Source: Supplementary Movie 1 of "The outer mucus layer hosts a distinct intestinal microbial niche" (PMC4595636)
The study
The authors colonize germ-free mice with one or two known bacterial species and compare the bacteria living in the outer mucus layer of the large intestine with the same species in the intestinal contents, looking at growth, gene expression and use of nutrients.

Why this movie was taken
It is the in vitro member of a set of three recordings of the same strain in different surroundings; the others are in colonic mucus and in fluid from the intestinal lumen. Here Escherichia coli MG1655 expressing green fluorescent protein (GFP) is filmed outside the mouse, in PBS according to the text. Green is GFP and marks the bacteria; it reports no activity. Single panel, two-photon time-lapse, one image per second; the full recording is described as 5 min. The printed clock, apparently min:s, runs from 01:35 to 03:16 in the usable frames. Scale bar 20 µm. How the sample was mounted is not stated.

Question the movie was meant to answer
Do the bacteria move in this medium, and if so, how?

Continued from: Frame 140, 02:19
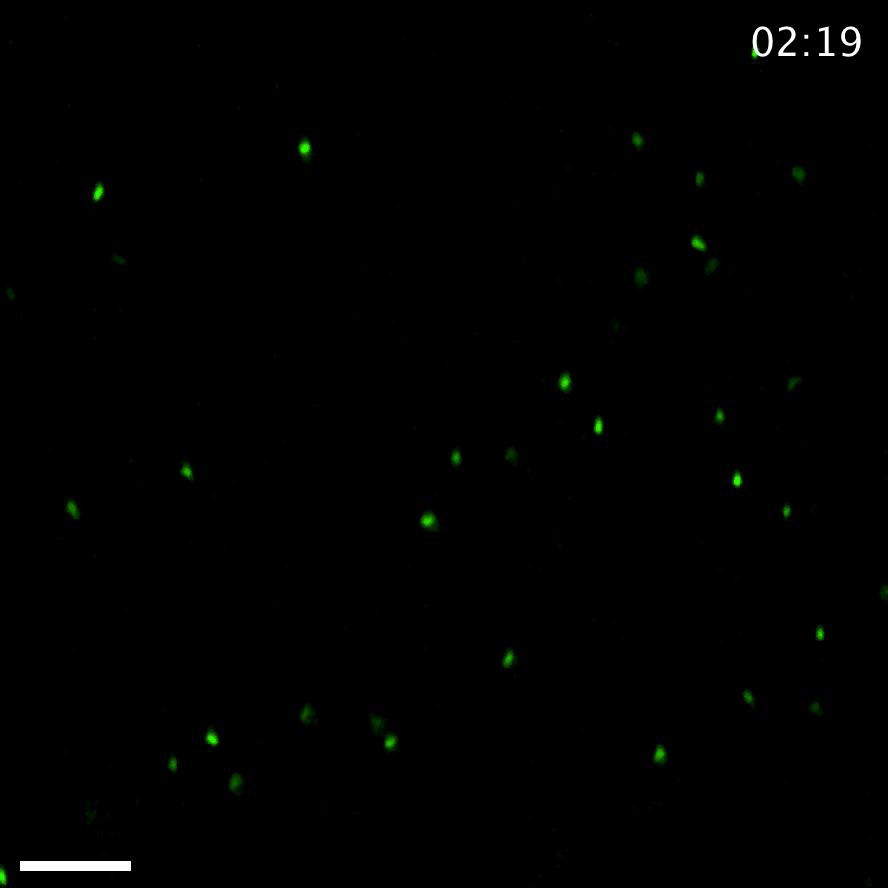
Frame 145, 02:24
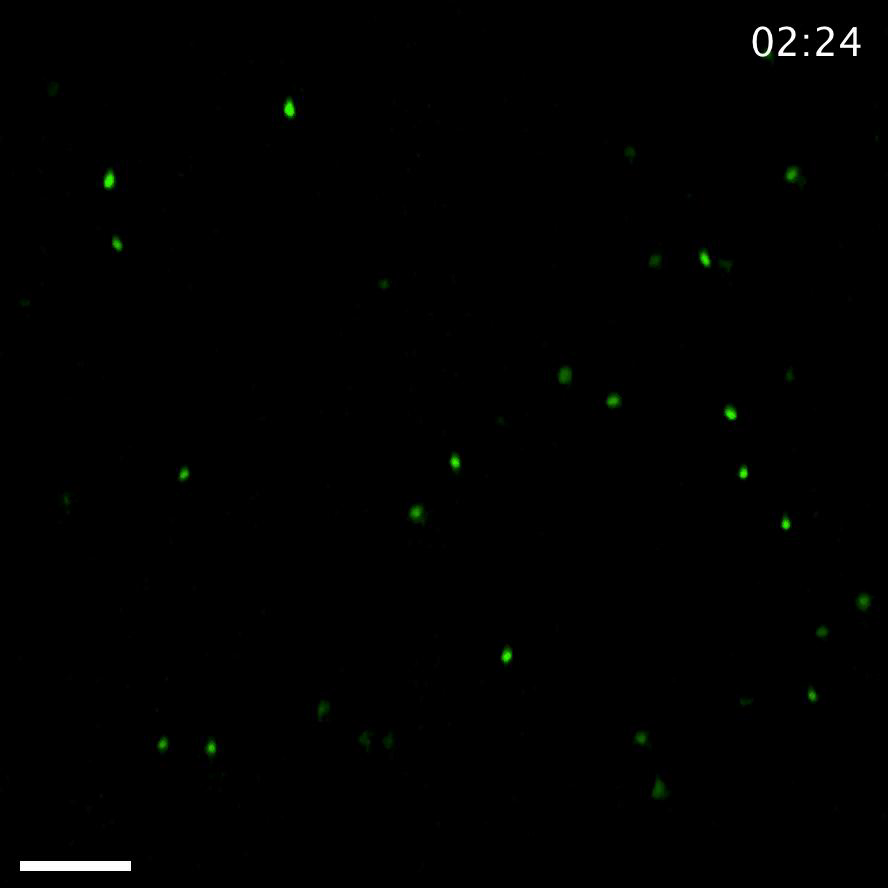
The *E. coli* cells still move mainly by Brownian motion, though this interval contains the longest displacement of a bright cell so far. Of about 32 cells followed over these 5 s, most end 0.5–4.5 µm away. The root-mean-square displacement rises to about 3.0–3.2 µm, including a shared drift of nearly 1 µm; without the drift it implies roughly 0.45 µm²/s, at the upper end of the earlier values.

The bright upper-left-of-centre cell covers about 7.5 µm in uneven, similarly directed steps, mostly along its apparent upright axis, which most cells share. That is unusual for pure diffusion, even allowing for drift. Weak propulsion cannot be excluded for this one cell, but about 1.5 µm/s is far below a normal run.

One upper-left cell sharpens within 2 s and stays bright while a lower-left one fades out, consistent with diffusion in depth. The central pair stays about 10 µm apart as its brighter member loses about half its signal within a second. A different dim cell between that pair and the next bright cell nearly vanishes. The upper-right pair stays resolved, about 4 µm apart.

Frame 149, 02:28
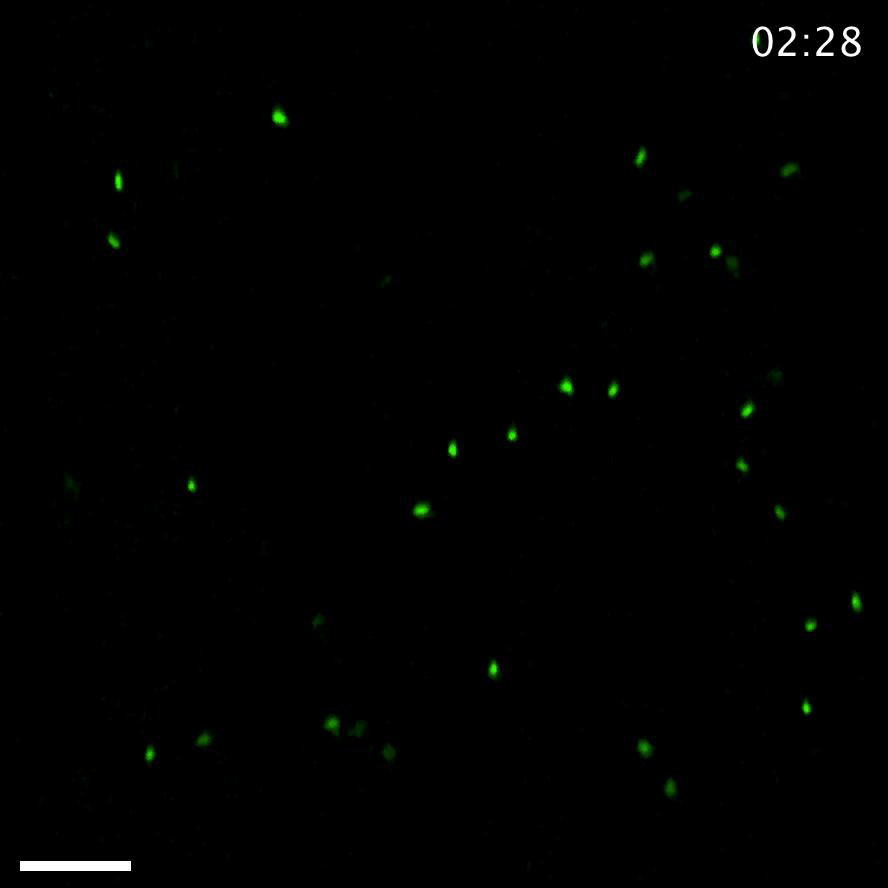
The *E. coli* cells are back to ordinary Brownian wandering, with no run in PBS. Of about 31 followed over these 4 s, most end 0.5–3.4 µm from where they began. The root-mean-square displacement falls to about 2.2 µm and the shared drift has nearly vanished, so the implied diffusion coefficient, about 0.3 µm²/s, returns to mid-range.

The bright cell left of centre near the top, which had covered 7.5 µm, now ends only about 2 µm away, after steps of 1–2 µm that partly double back. Its earlier directed stretch was therefore not sustained and was more probably chance plus drift, though a brief weak spurt cannot be excluded.

The nearly vanished central cell brightens strongly within 2–4 s. The dimmed member of the central pair also recovers its full signal, about 8–10 µm from its partner. Recovery that fast favours movement through the focal section over bleaching or new GFP. A rod right of centre switches its tilt more than once while moving about 3 µm, consistent with thermal torque. The upper-right pair closes, then reopens to about 4 µm, again without sticking.

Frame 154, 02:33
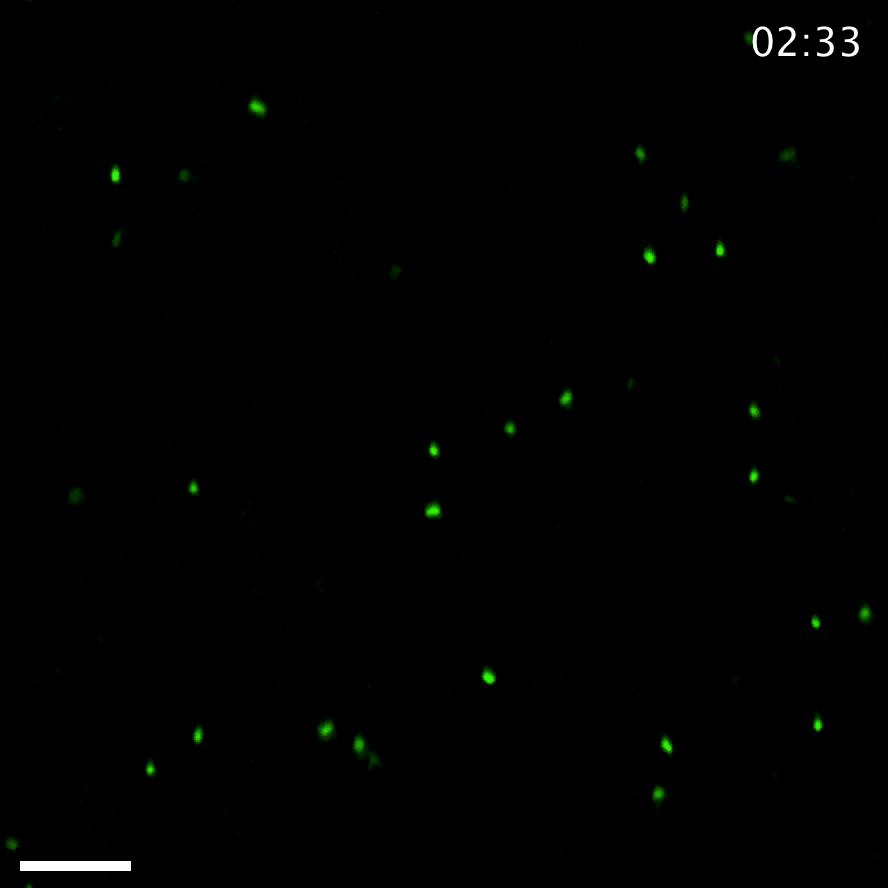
The *E. coli* cells continue to diffuse, with no run in PBS. Of about 33 followed over these 5 s, most end 0.5–4 µm away. Their root-mean-square displacement, near 2.3 µm, implies about 0.27 µm²/s, and shared drift is only about 0.3 µm. The farthest is again the bright cell left of centre near the top, which ends about 4.4 µm away. It lingers, then makes a step of over 2 µm in the last second; one displacement this long is expected among 33 diffusers, although a feeble push remains possible.

A rod just left of centre turns from sideways to upright and back while ending only about 2 µm away, consistent with thermal torque. One small cell near the centre dims and then recovers within 5 s, favouring movement in depth over bleaching. The fainter upper-right partner fades out after another close approach, so their separation can no longer be followed. A cell also enters at the lower left edge.

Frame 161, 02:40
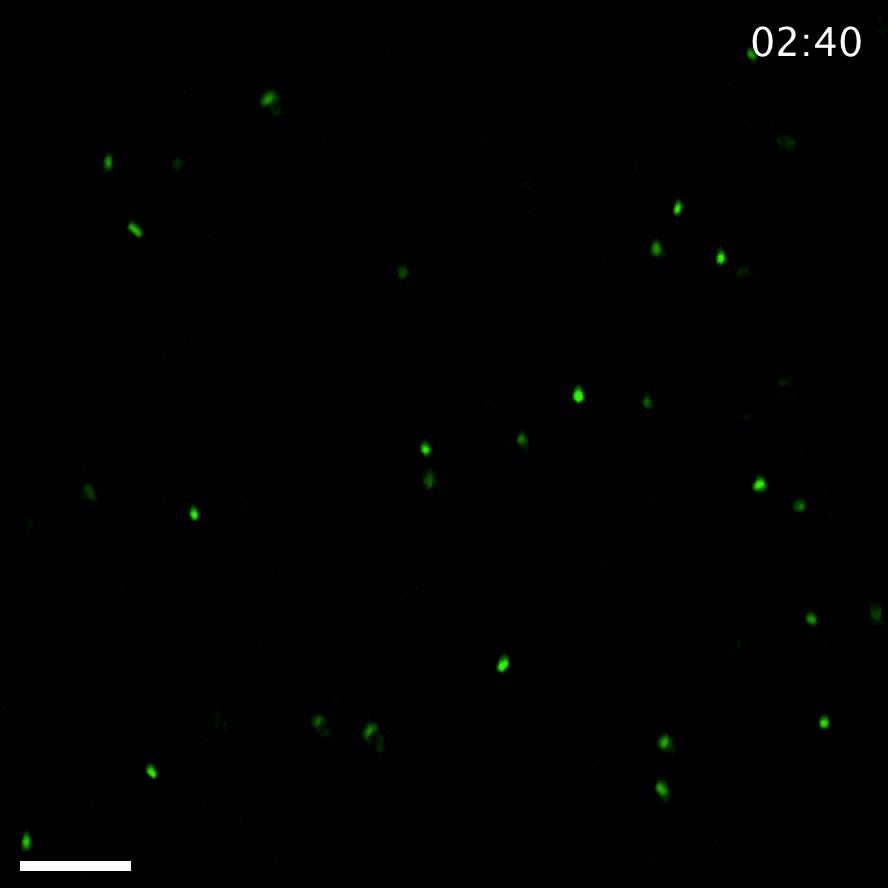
The *E. coli* cells keep diffusing, with no swimming run in PBS. Of about 31 followed over these 7 s, most end 0.5–4.5 µm away. Their root-mean-square displacement, near 2.8 µm against 2.3 µm over the previous 5 s, fits square-root growth (2.7 µm) better than straight travel (3.2 µm). Allowing for about 1 µm of shared drift, this gives roughly 0.23 µm²/s.

The farthest traveller, just left of centre, covers about 5.5 µm and dims on the way. It turns repeatedly, lying across its path at first and along it for much of the later travel, so its orientation does not reveal thrust. A cell farther left ends about 4.6 µm the opposite way, so flow cannot explain both. It strays more than 2 µm sideways in one second and then turns back, as a diffusing cell would and a steady swimmer would not.

A lower-left rod nearly vanishes while an upper-left one sharpens, consistent with depth movement. A faint companion stays about 3–4 µm from a lower cell. Since the two were about 7 µm apart at 02:28, this is probably a chance neighbour rather than a linked cell or a defocus fringe.

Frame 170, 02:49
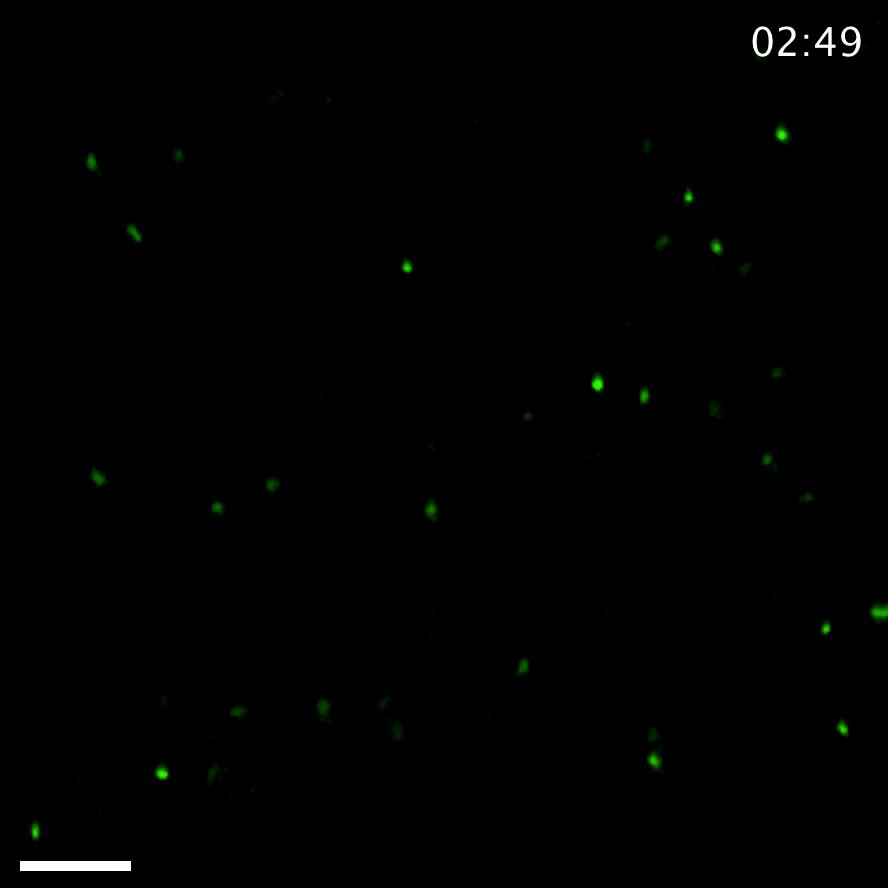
The *E. coli* cells still diffuse, with no swimming run in PBS. Of about 28 followed over these 9 s, most end 0.5–4.5 µm away, with a root-mean-square displacement near 3.0–3.2 µm against 2.8 µm over the previous 7 s; square-root growth predicts about 3.2 µm and straight travel 3.6 µm. Without a shared drift of about 1.5 µm, this gives roughly 0.2 µm²/s. The two farthest travellers each cover just over 5 µm in opposite directions, so neither flow nor a common response explains both.

The number of bright, well-focused cells falls from nearly 20 to about 12, while about 35 cells stay detectable. The fall takes only seconds, so many cells probably move out of best focus, by chance or through a small focus shift; bleaching may add to it.

A right-edge rod brightens and turns sideways while hardly travelling, consistent with thermal torque and movement in depth. One upper-right cell also brightens strongly as a central and an upper-left cell nearly vanish. The lower cell and its faint companion are now two dim bodies about 5.5 µm apart, after a varying gap, as expected of separate cells.

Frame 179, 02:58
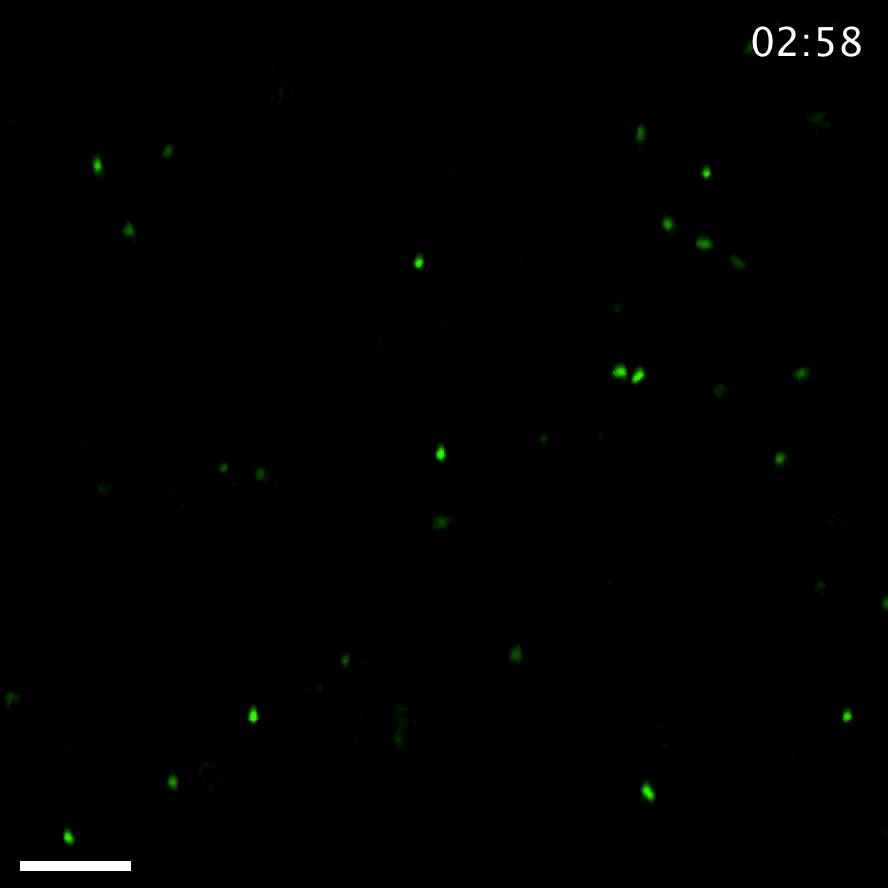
The *E. coli* cells still diffuse, with no swimming run in PBS. Of about 29 followed over these 9 s, most end 1–5 µm away, with a root-mean-square displacement near 3.7 µm, above that of the previous 9 s. Without about 1.3 µm of shared drift, this gives roughly 0.35 µm²/s, within the earlier range.

The two farthest well-followed cells each cover just over 7 µm, only about 0.8 µm/s and still in the tail expected from diffusion plus drift; weak propulsion is not excluded. The lower-left corner cell goes about 6 µm largely across its apparent long axis. Most elongated cells share that upright look even as they turn, which probably comes partly from the imaging, so this is weak evidence about thrust.

Two bright cells right of centre close from about 9 to 3.4 µm, mostly in the last 4 s, but remain distinct and reorient separately, suggesting a chance approach. A near-invisible central cell becomes bright while the brightest upper-right one fades within 3–5 s, again favouring movement in depth over bleaching.

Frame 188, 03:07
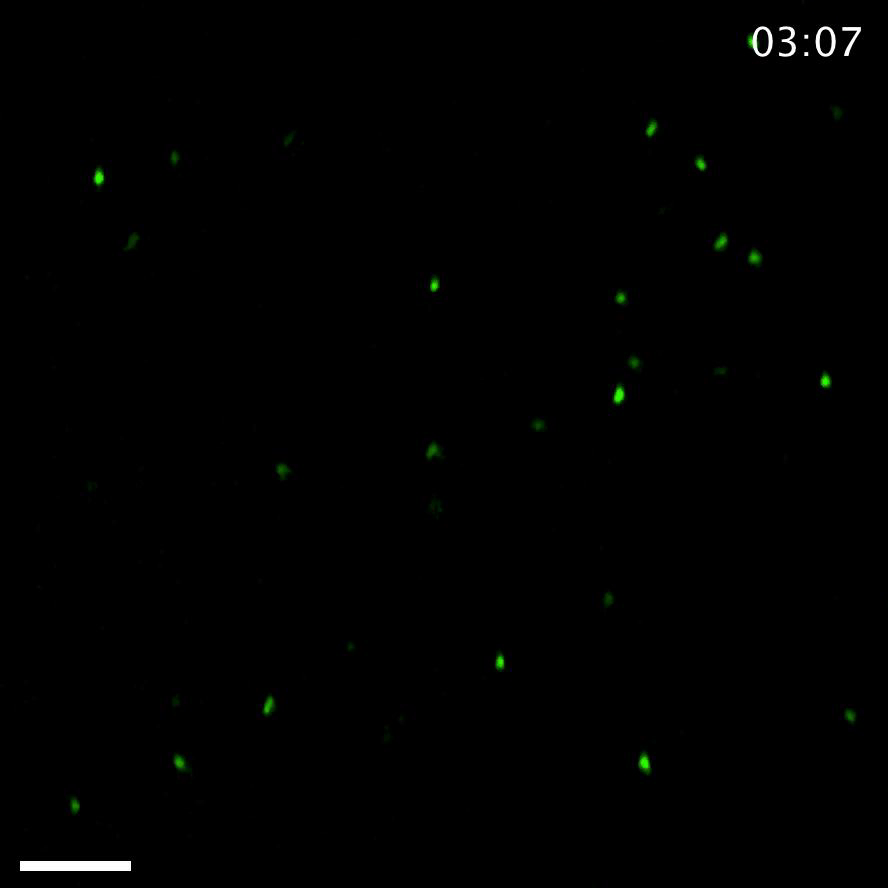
The *E. coli* cells are still diffusing, with no swimming run in PBS. Of about 28 followed over these 9 s, most end 1–5 µm away, with a root-mean-square displacement near 3.2 µm; without about 1.1 µm of shared drift, this gives roughly 0.24 µm²/s. The farthest well-followed cell, at lower left, covers only about 5.6 µm. Its lower-left neighbours shift the same way while several upper-left cells go the opposite way. This could be chance or weak local flow, which subtracting one average drift would miss.

The two bright cells right of centre stay within about 2.4–3.4 µm for 6 s, almost touching, then part to over 6 µm in the last 3 s. Their approach was therefore a passing encounter without lasting adhesion, although which cell went which way is uncertain. A central cell dims sharply within 2 s and one at right vanishes while others brighten, consistent with movement in depth.

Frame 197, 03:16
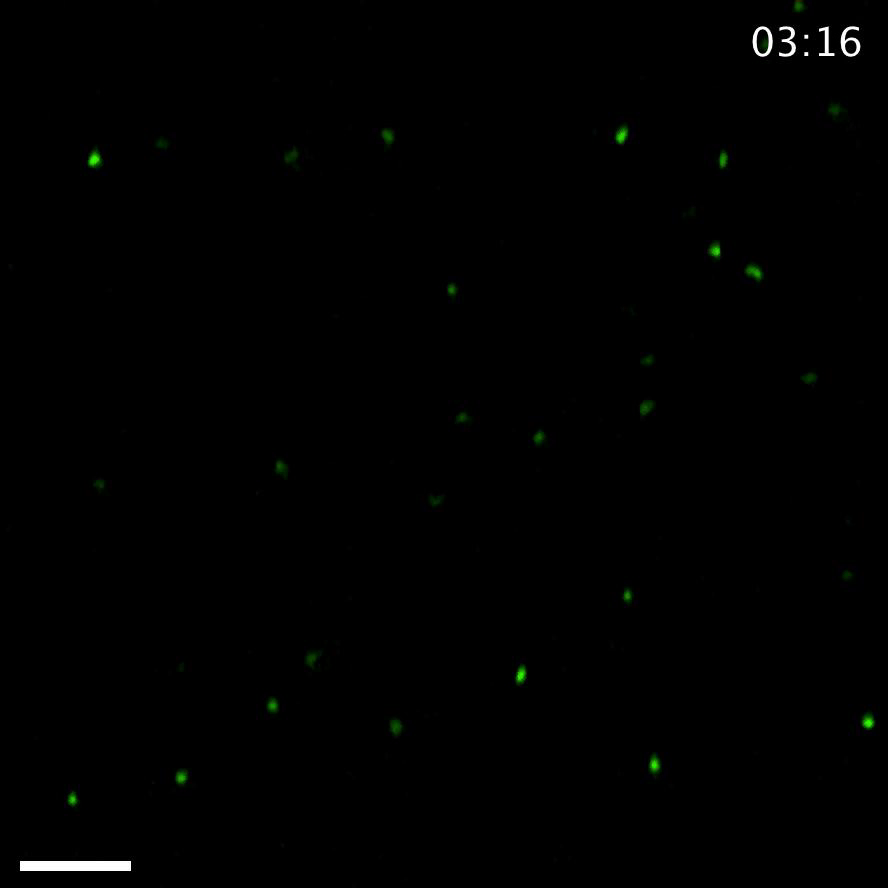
The *E. coli* cells are still diffusing in PBS, and the usable sequence ends without a swimming run. Of about 29 followed over these 9 s, most end 0.6–5 µm away, with a root-mean-square displacement near 3.5–3.7 µm. Without about 0.9 µm of shared drift, this gives roughly 0.36 µm²/s, within the earlier range. The farthest, a dim central cell, covers about 8 µm, mostly in similar directions, though it almost disappears near 03:10. This is rare for diffusion, so a feeble push is possible, but 0.9 µm/s is far below a normal run.

An upper-right rod changes tilt repeatedly within seconds and partly doubles back, consistent with thermal torque. Two bright cells dim sharply in the last 2 s while a right-edge cell brightens, favouring movement in depth over bleaching.

Across 101 s, the population thus moves mainly as passive particles. About 30 cells are now detectable against about 40 at 01:35, and fewer are bright; slow bleaching, settling or focus drift could each do this. No bright cell jumps beyond diffusive reach between frames, so fast swimming in this plane is unlikely. Whether flagella are absent or idle remains open.

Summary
Single GFP-marked *E. coli* are suspended in PBS, and thermal collisions with water molecules move and turn them. From 01:35 to 03:16, about 30 cells at a time could be followed. Over intervals of 3–9 s, most ended within about 5 µm of their starting points. Root-mean-square displacement was 2.2–3.7 µm, which gives a diffusion coefficient of roughly 0.2–0.45 µm²/s, about 0.3 overall, plausible for a bacterium in a watery medium. Mean-square displacement grew almost in proportion to time, successive one-second steps were uncorrelated, and no cell made a run at the usual 10–30 µm/s.

Rods also reoriented within seconds without travelling far, for example at 01:51 and 02:14. Cells dimmed and recovered within 2–5 s, as at 02:28, probably by drifting through the focal section rather than by changing GFP content. Weak shared drift, up to about 1.5 µm per interval, came and went. The population stayed dispersed, with no obvious clumping, division or lasting change in mobility. Detectable cells fell from about 40 to 30, and bright ones dropped mainly around 02:40–02:49; focus drift, settling or bleaching could each contribute.

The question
In PBS the bacteria do move, but mainly by Brownian motion with slight drift, and I see no active swimming. The movie answers this clearly for the population. The intervals 01:35–01:39 and 01:59–02:06 show short displacements, unrelated directions and no growth expected of straight travel. Cell orientation adds little, because most elongated cells share one apparent axis, probably partly from the imaging.

One frame per second is enough to see swimming in this strain: in the companion movie in luminal fluid, many cells make runs of several micrometres per second, while others stay put. In PBS no bright cell was lost beyond 4 µm between frames. In the mucus movie, cells hardly move at all, well below the PBS mobility.

The answer is only partial for individual cells and for cause. A few long tracks, at 02:24 and 03:16, leave feeble propulsion possible. Unlabelled flagella may be absent or idle.

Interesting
1. The cells do not swim although PBS seems to let them move freely, while the same strain swims in luminal fluid. Motile and non-motile versions of MG1655 exist, differing in *flhDC* expression (PMC5100188), but a fixed inability of the strain is less likely given the luminal swimmers. More probably these cells lacked flagella after their growth history, or had idle motors for lack of energy. I am confident about non-swimming, not its cause. Flagellin staining, *flhDC* sequencing of both samples, and moving one batch from PBS into luminal fluid or an energy source would separate these.

2. Cells meet without lasting adhesion. The upper-right pair closed and parted repeatedly from 01:59 to 02:28, and another pair did so between 02:58 and 03:07. The surfaces may have little stickiness in PBS, but confidence is moderate because depth separation could mimic contact. Fast three-dimensional tracking, comparing PBS with mucin and with adhesin mutants, would test it.

3. A few cells took unusually directed paths: about 7.5 µm at 02:19–02:24 and 8 µm at 03:07–03:16. Chance plus local drift is most likely, and weak propulsion is possible; confidence is low. Passive beads filmed alongside, killed cells and a motor mutant would show whether such tracks exceed the passive tail.

